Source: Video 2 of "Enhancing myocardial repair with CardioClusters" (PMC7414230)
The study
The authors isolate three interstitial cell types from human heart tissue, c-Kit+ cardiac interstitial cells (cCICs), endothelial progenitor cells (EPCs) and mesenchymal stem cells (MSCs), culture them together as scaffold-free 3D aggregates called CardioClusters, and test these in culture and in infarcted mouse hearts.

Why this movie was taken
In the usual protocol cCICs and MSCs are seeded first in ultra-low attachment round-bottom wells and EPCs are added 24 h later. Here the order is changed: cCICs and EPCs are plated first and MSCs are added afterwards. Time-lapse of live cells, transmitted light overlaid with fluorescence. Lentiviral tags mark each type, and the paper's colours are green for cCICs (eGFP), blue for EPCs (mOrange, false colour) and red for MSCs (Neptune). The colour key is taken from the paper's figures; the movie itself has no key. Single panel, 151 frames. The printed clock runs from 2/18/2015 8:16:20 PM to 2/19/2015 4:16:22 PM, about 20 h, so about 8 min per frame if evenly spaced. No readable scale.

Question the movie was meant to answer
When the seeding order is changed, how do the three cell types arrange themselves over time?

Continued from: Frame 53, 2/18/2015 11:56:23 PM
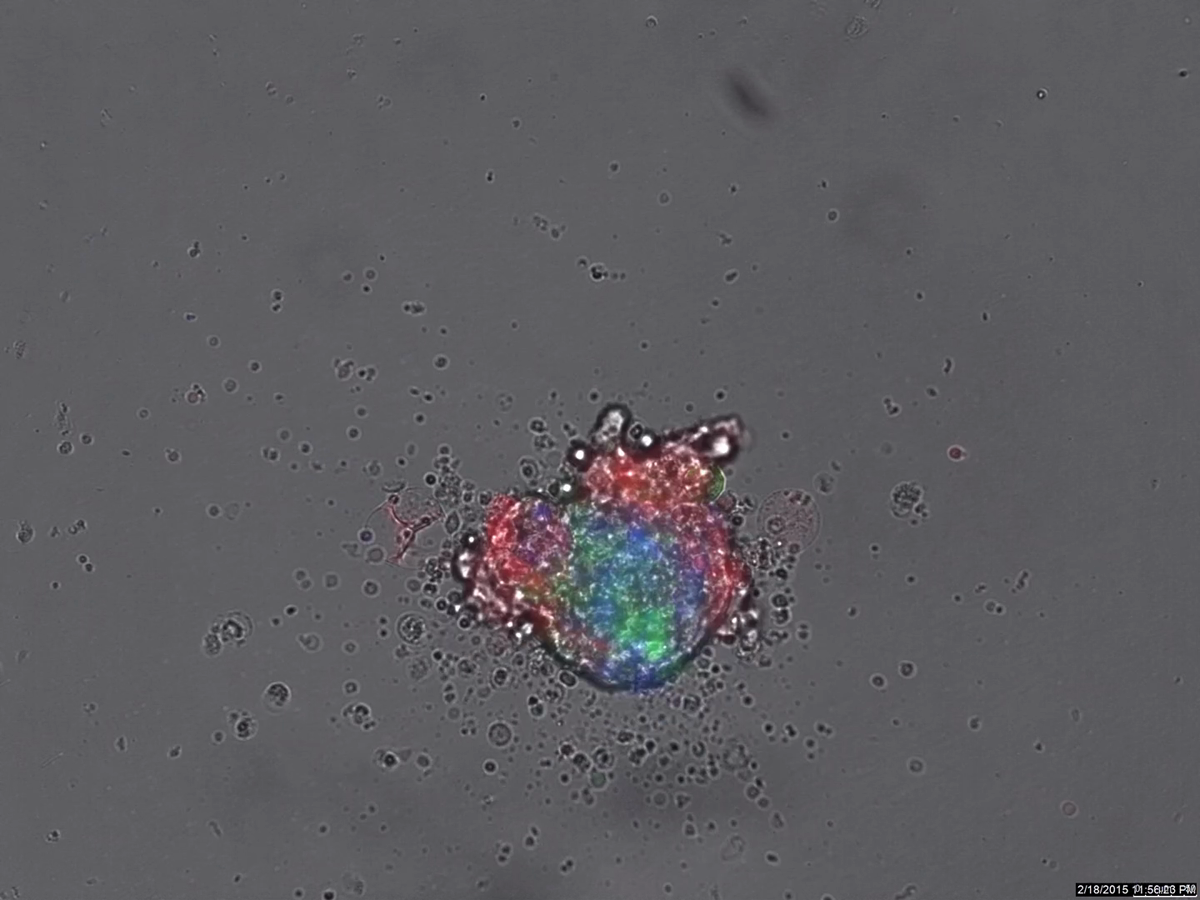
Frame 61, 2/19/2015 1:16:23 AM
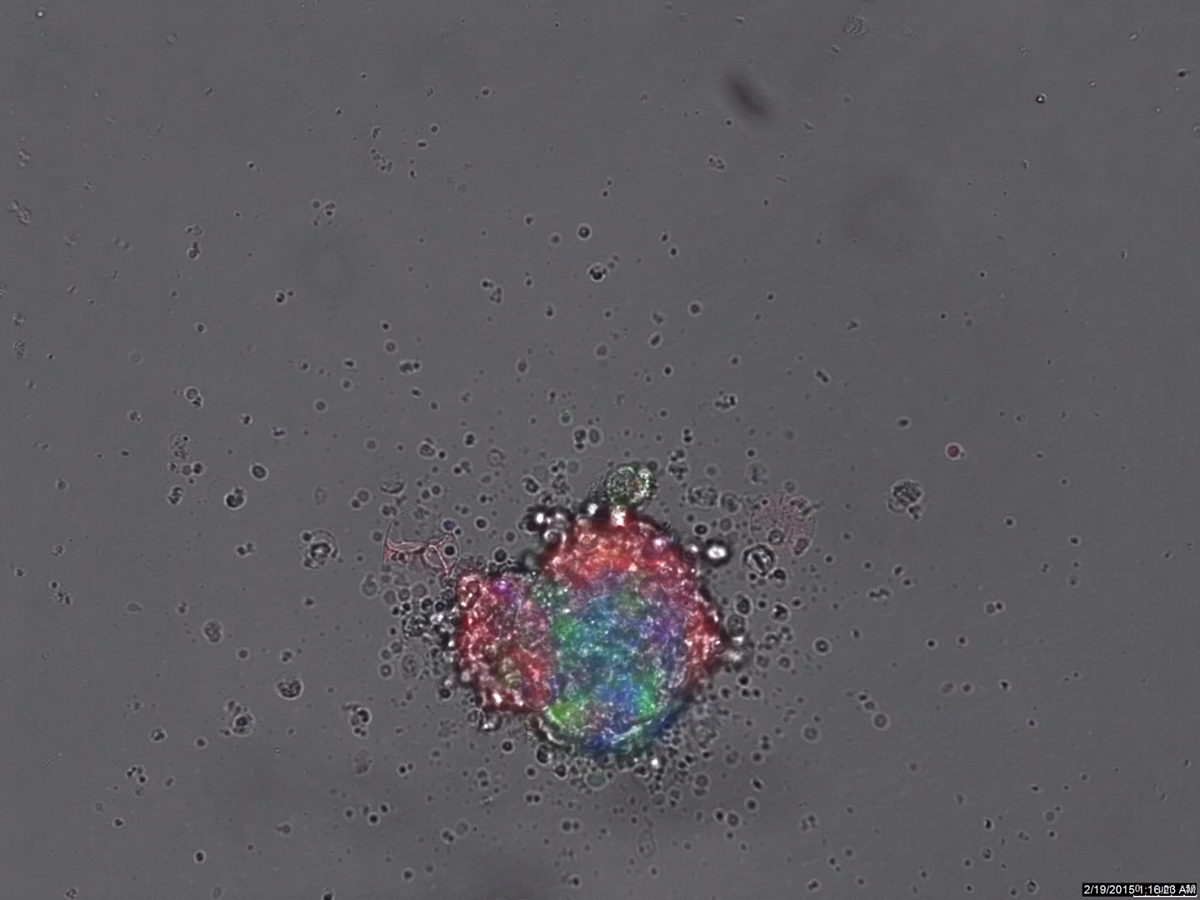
The upper MSC lobe and the side crescent are fusing into one cap over the founders. The lobe's blunt projections shorten within 10 to 30 minutes, leaving a peak that lowers over the last 40 into a broad dome continuous with the crescent, so the whole assembly becomes more compact. Cortical tension at the free MSC surface, balanced by MSC-founder adhesion, would smooth it this way. The assembly turns counterclockwise during the first 40 minutes and then partly back, but the rounding survives both turns.

The mOrange-bearing lobe also packs into a smoother block, yet a cleft still divides it from the cap and its border with the founders stays sharp. It is therefore attached but not blending in.

The eGFP remnant rides to the cap's top and by 70 minutes stands outside as a granular sphere, then crumples. Its earlier tucking beneath the lobe was thus temporary, and the tissue is probably excluding a dead cCIC. Founders stay mixed, with their lower side uncovered.

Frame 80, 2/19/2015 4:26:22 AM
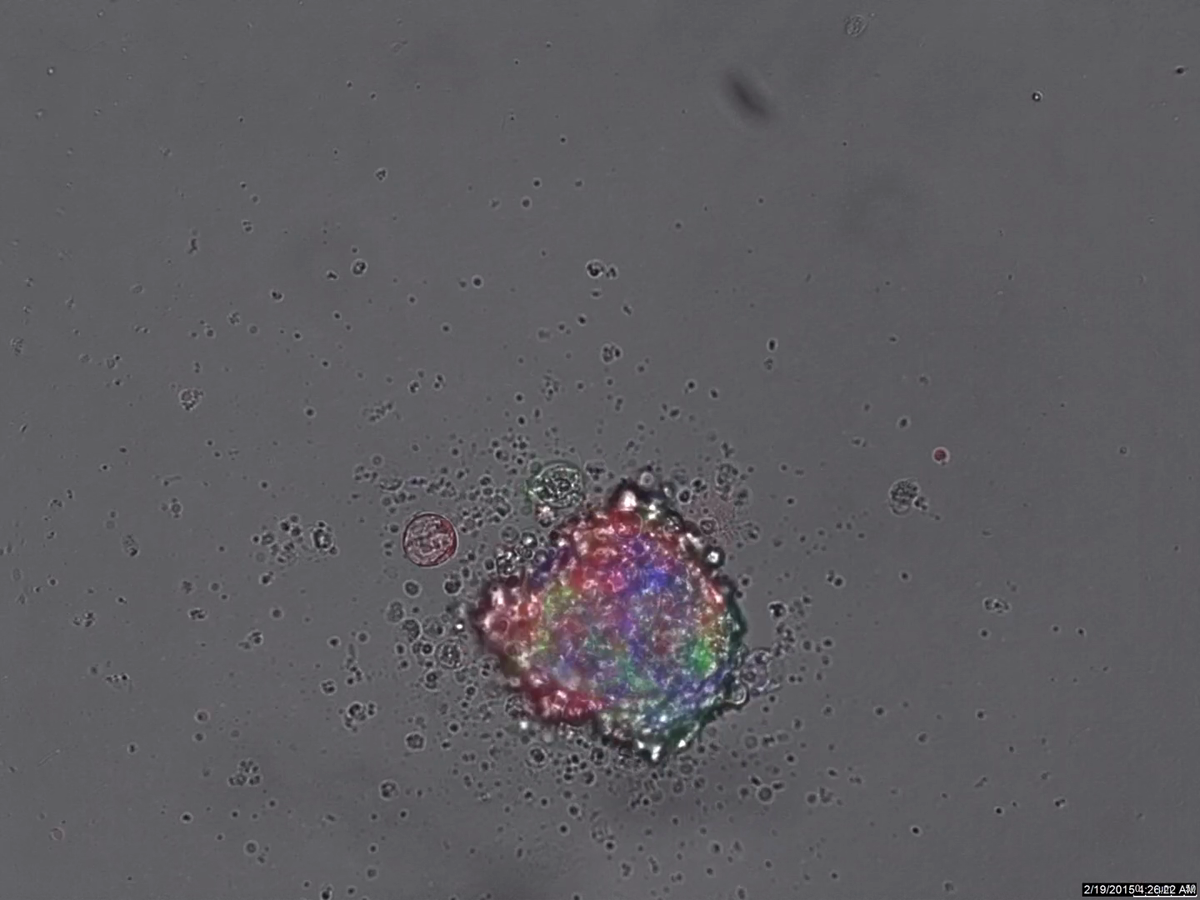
The last separate MSC lobe, the mOrange-bearing one, is now blending into the assembly, so its "attached but not blending in" state was a stage on the way to fusion. The cleft beside the cap shallows by 30 to 40 minutes, but a notch persists at the surface. By about 100 minutes the lobe is reduced to a knob below that notch, with Neptune-positive tissue tapering along the founders' lower side. Change is slower afterwards, though the knob shortens further. Cortical tension and growing MSC-founder adhesion would round the mass this way.

The sharp MSC-founder border also blurs, and Neptune mingles with eGFP and mOrange across much of the face. MSCs may be spreading over the founders or beginning to intermix with them. Out-of-plane rolling probably contributes, since the cap's far side loses Neptune while eGFP and mOrange reach that rim. Entry therefore remains unproven, and no cell-type layering is evident.

Outside, the torn Neptune-positive remnant becomes a sphere by 40 minutes, and the crumpled eGFP one, after rounding and crumpling again, is round by the end, probably resealed or unfolded membranes of dead cells.

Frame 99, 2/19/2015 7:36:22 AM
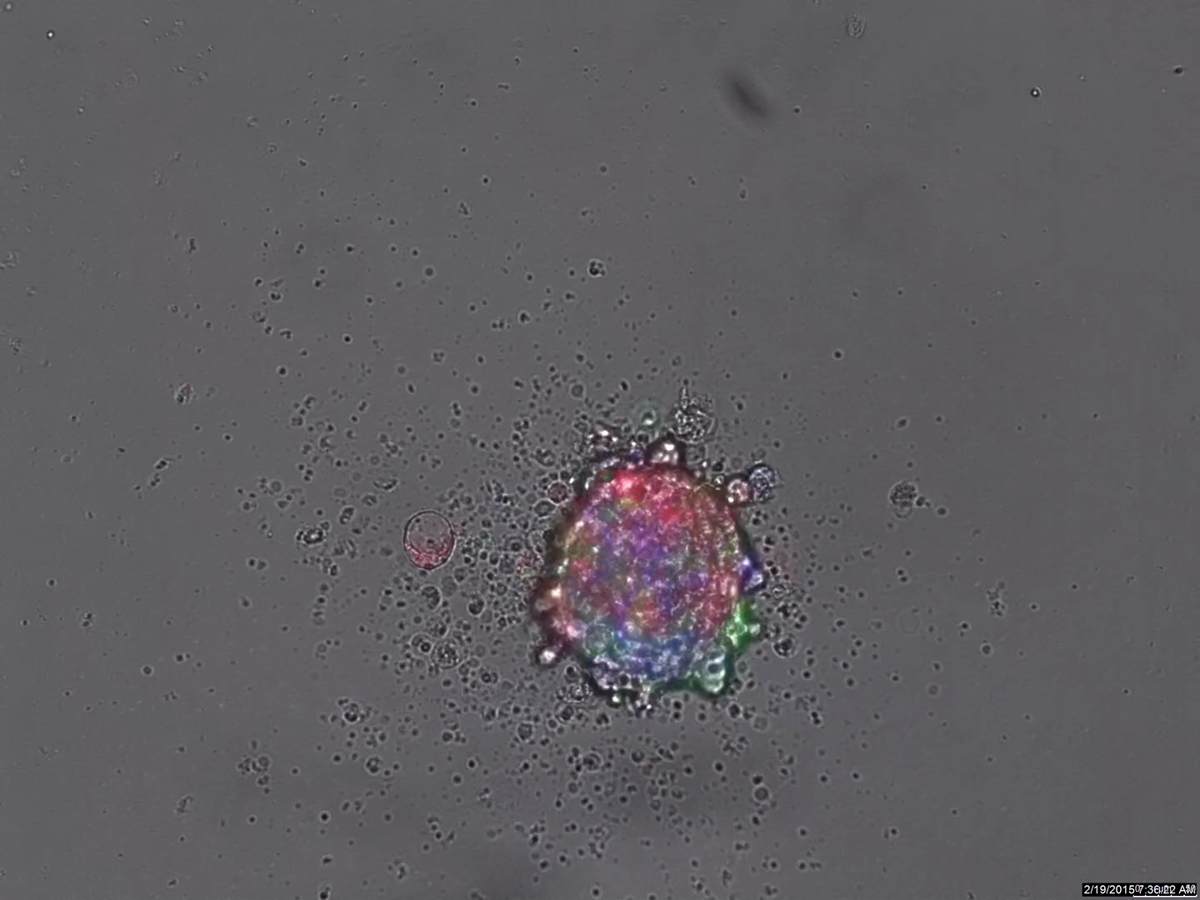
The late MSCs and founders now form one compact ovoid, completing the lobe fusion begun earlier. The last MSC knob is absorbed within about 60 minutes, and most of the narrowing happens then too. The projected area ends a little under a tenth smaller, consistent with actomyosin tension across joined MSC-founder contacts, although tilting or cell loss could contribute. Fine arcs along one side suggest surface cells stretched circumferentially under this tension.

The larger eGFP and mOrange patches on the face break into a finer speckle among Neptune signal, with patch width falling by about a third. MSCs are therefore spreading over the founders, intermixing with them, or both; depth is unresolved. Founders still dominate the lower pole and its rim, so the MSC coat is incomplete and no core-shell order appears.

Compaction leaves some cells out. From about 90 minutes, round cells stand off the upper rim, including a faintly mOrange-positive one, probably extruded or poorly adherent. By the end, eGFP-positive tissue bulges into blunt knobs at the lower rim, perhaps blebbing or loosening cCICs.

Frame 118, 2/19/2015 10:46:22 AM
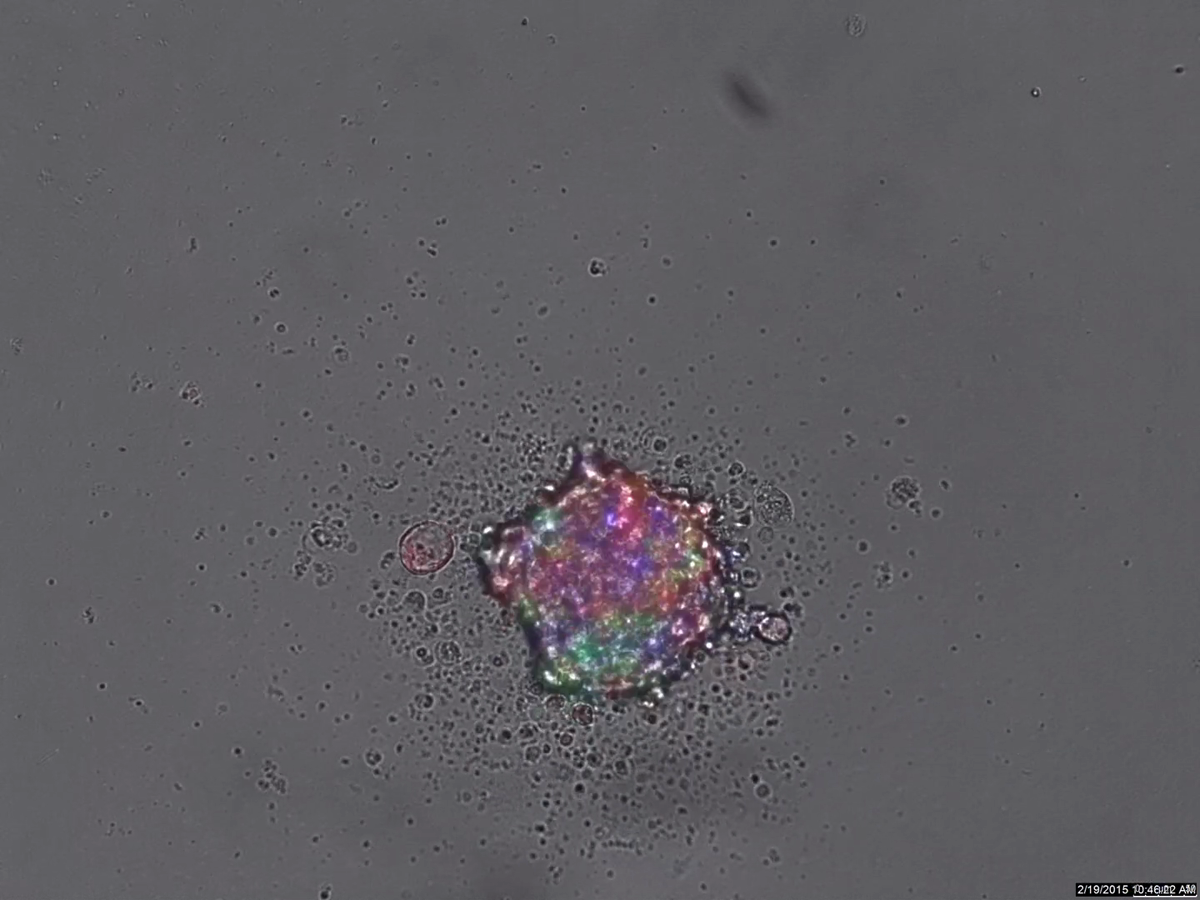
The mass goes on compacting while Neptune signal redistributes across it. Its projected area falls by a further 10 to 15%, rather more than in the previous three hours, so actomyosin tension probably still acts across the fused tissue, with cell loss or rolling as possible contributors. The broad Neptune cap breaks into patches, and mOrange and eGFP signals appear among them. Patch width dips in the first 40 minutes but then returns, so mixing does not become steadily finer. Some eGFP-rich tissue still gathers at the lower pole, so mixing is uneven and there is no core and shell. Neighbour exchange could do this, but the mass also turns 25 to 30 degrees clockwise, mostly in the first 90 minutes, and overlaid depths would look similar.

The surface stays mechanically active: it turns angular within 30 minutes, smooths to an oval by 150, then becomes roughly pentagonal in the last 30. Uneven cortical contraction between bulging rim cells probably draws in these edges, though rolling could expose a rougher side.

The eGFP-positive knobs flatten into the lower rim within about 100 minutes, so my suggestion of loosening cCICs looks wrong. A pair of round cells stands off one flank, probably the pair seen earlier at the upper rim, carried round by the turn and only weakly tethered. The Neptune-positive remnant stays outside.

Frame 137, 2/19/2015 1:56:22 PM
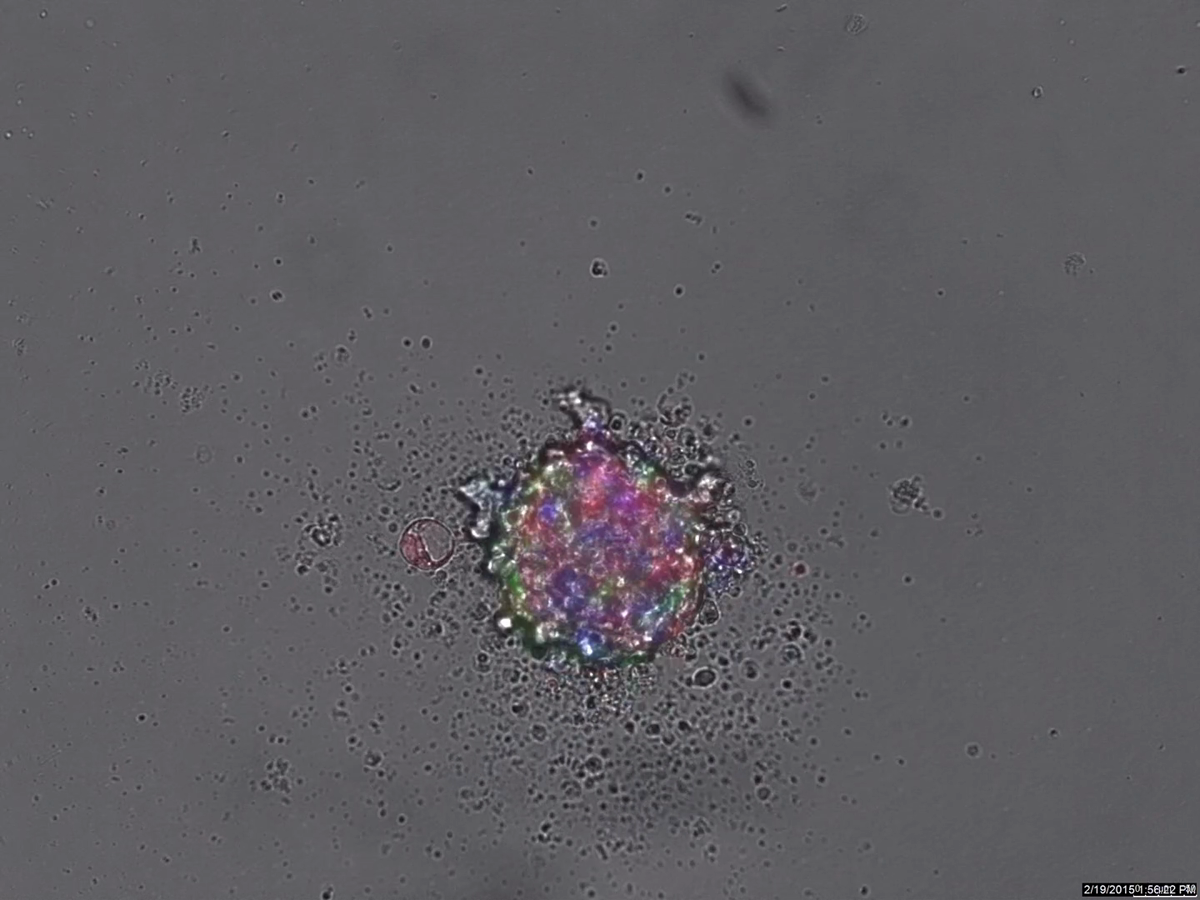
The mass reshapes more than it shrinks. The pentagon gives way to a rounder body by about 60 minutes with no clear loss of projected area; a slight decrease, a tenth at most, follows later. Cortical tension rounding the surface would explain this, and rolling could contribute.

Loosely held cells gather outside. Knobs multiply around the rim, and by 60 minutes a clump with little MSC signal stands off the upper flank and stays tethered there. The outer cell of the flank pair holds on its short mOrange-positive stalk to about 110 minutes, swells into a paler Neptune-positive sphere by 120 to 130, and is then hard to tell from an mOrange-positive clump at that rim, so it probably died rather than rejoined. A cell on top also swells into a sphere by 130 minutes and then turns ragged, suggesting injury.

The lower eGFP patch breaks up after 60 minutes. By the end eGFP is strongest along parts of the rim, while Neptune and mOrange intermingle across the face. The share of eGFP-dominated spots at the rim is no higher than at the start, so nothing shows cCICs moving outward, and patchy signal and unresolved depth do not establish a shell.

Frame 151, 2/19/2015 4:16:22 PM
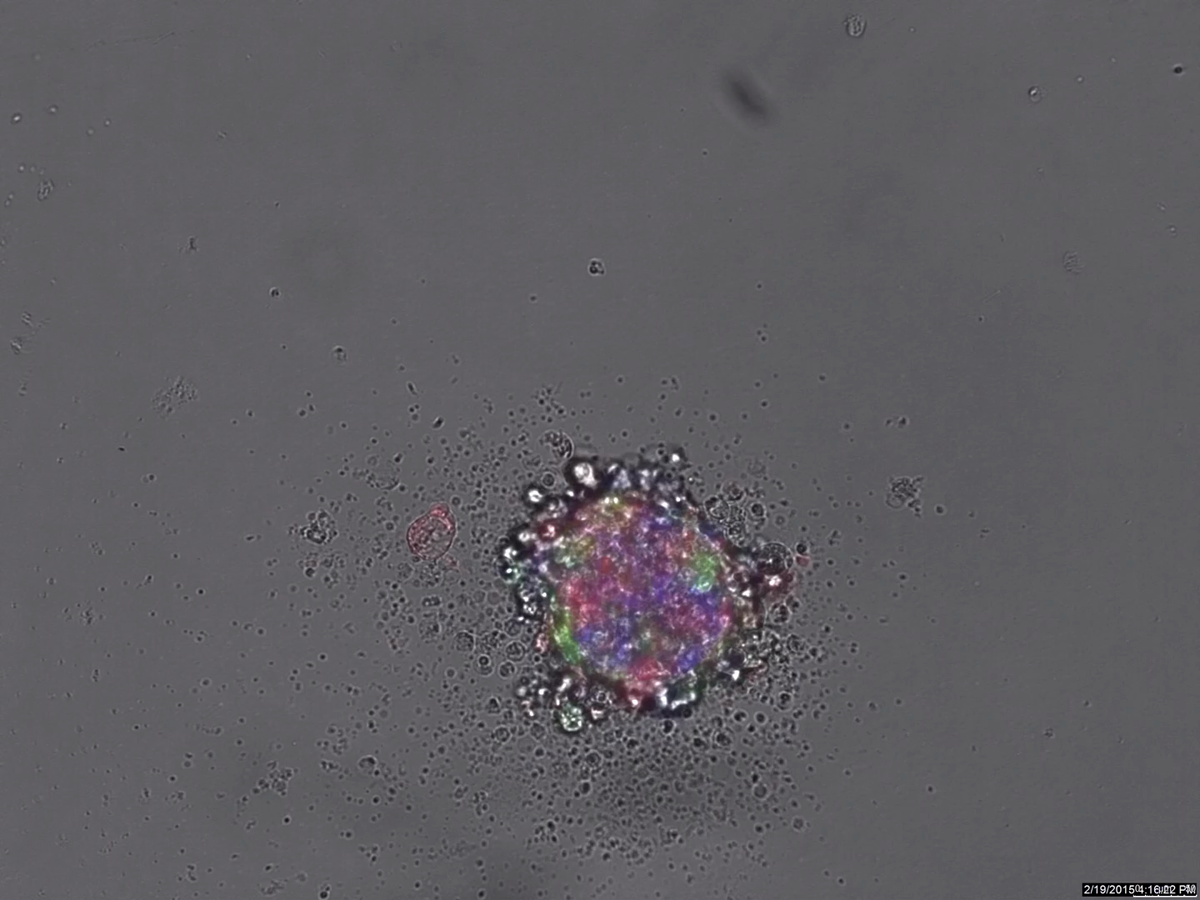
The three cell types end as one compact, finely mixed mass that is still losing cells at its surface. Its fluorescent body becomes rounder and finishes perhaps 10 to 15% smaller. Continued actomyosin tension fits, but cell loss probably contributes: round, bright-edged cells multiply around the rim, mostly after the first 50 minutes, with little label in many. They may be dying or extruded cells. The injured cells tethered at the top form a short column at 50 minutes, then collapse into round cells by 70, while the clump on the upper flank stays attached. A weakly eGFP-positive strand extends from the lower rim by 120 minutes and shortens into a cluster by the end.

Neptune and mOrange stay intermingled across the face. eGFP persists in patches on both flanks, one inside the rim, so no outward movement of cCICs is evident. The late MSCs ended neither as a separate lobe nor as a visible continuous shell, so arrival order alone did not fix position here, although unresolved depth leaves true intermixing unproven.

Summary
Without a substrate to grip, the cells could build tissue only by adhering to and pulling on one another. At 3:16 PM, rounded MSCs lay around a compact, patchy cCIC–EPC aggregate. They gathered within 20 minutes, probably by settling, then cohered into groups. Weak links failed repeatedly, including a bridge lost by 5:26 PM, but attachments to the aggregate held well enough for MSCs and founders to turn through the same angles. By 7:46 PM, MSCs formed separate Neptune-positive lobes on the founders. From about 9:26 PM these lobes broadened, making a cap by 1:16 AM and fusing with the founders into one ovoid by 7:36 AM. The markers became interspersed, and from 4:26 AM to 4:16 PM the projected fluorescent area fell by roughly 30% while round cells collected outside. By the printed clock the movie spans 25 h. Cadherin adhesion and the actin cytoskeleton are needed for aggregation in other spheroids (PMC6361217) and probably drove lobe fusion and rounding here, but neither was measured.

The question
Partly answered. With MSCs added last, the three types passed through an ordered stage: MSCs outside, as lobes (5:26 and 7:46 PM) and then an incomplete cap (1:16 AM), over mixed cCICs and EPCs. This order was transient. By 10:46 AM, and still at 4:16 PM, Neptune, mOrange and eGFP were interspersed across the face, with patchy eGFP near the rim and no visible core and shell. Arrival order therefore did not fix the final visible pattern. The movie cannot show whether MSCs entered or only overlie founders, because depths are superimposed. The companion movie of the usual order is a partial control: EPCs added last to a cCIC–MSC aggregate also formed lobes on one side within about 3.5 h, then fused, and their signal covered most of the face by about 12 h. The lobe-then-fuse sequence thus seems to follow from late addition rather than from MSC identity, but each order is one cluster.

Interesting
First, MSCs cohered as lobes for hours before spreading over the founders, and late EPCs did much the same in the companion movie. Adhesion between newcomers and founders may strengthen slowly, producing a wetting-like transition. I am fairly confident of the sequence, but not the cause. Cadherin blocking, blebbistatin and surface-tension measurements would test it.

Second, large blocks of Neptune and eGFP signal broke up after fusion: their typical width roughly halved between about 4:26 and 8 AM and ended about a third smaller. The width of eGFP–mOrange patches ended close to that of the original founders, so the change may be MSC signal spreading over them rather than founders exchanging neighbours. Confidence is low, because overlying cells or rolling could look similar. Light-sheet tracking of labelled nuclei, with a founder-only control, would distinguish these.

Third, the final fluorescent body is only about as wide as the founder aggregate alone, despite the added MSCs, while small bodies and round cells accumulated outside. Compaction may accompany extrusion or death. I am confident of the accumulation, but not of its cause or the net cell loss, since thickness is unknown. Live caspase and membrane-integrity dyes, volume imaging and counts of each type would test this.

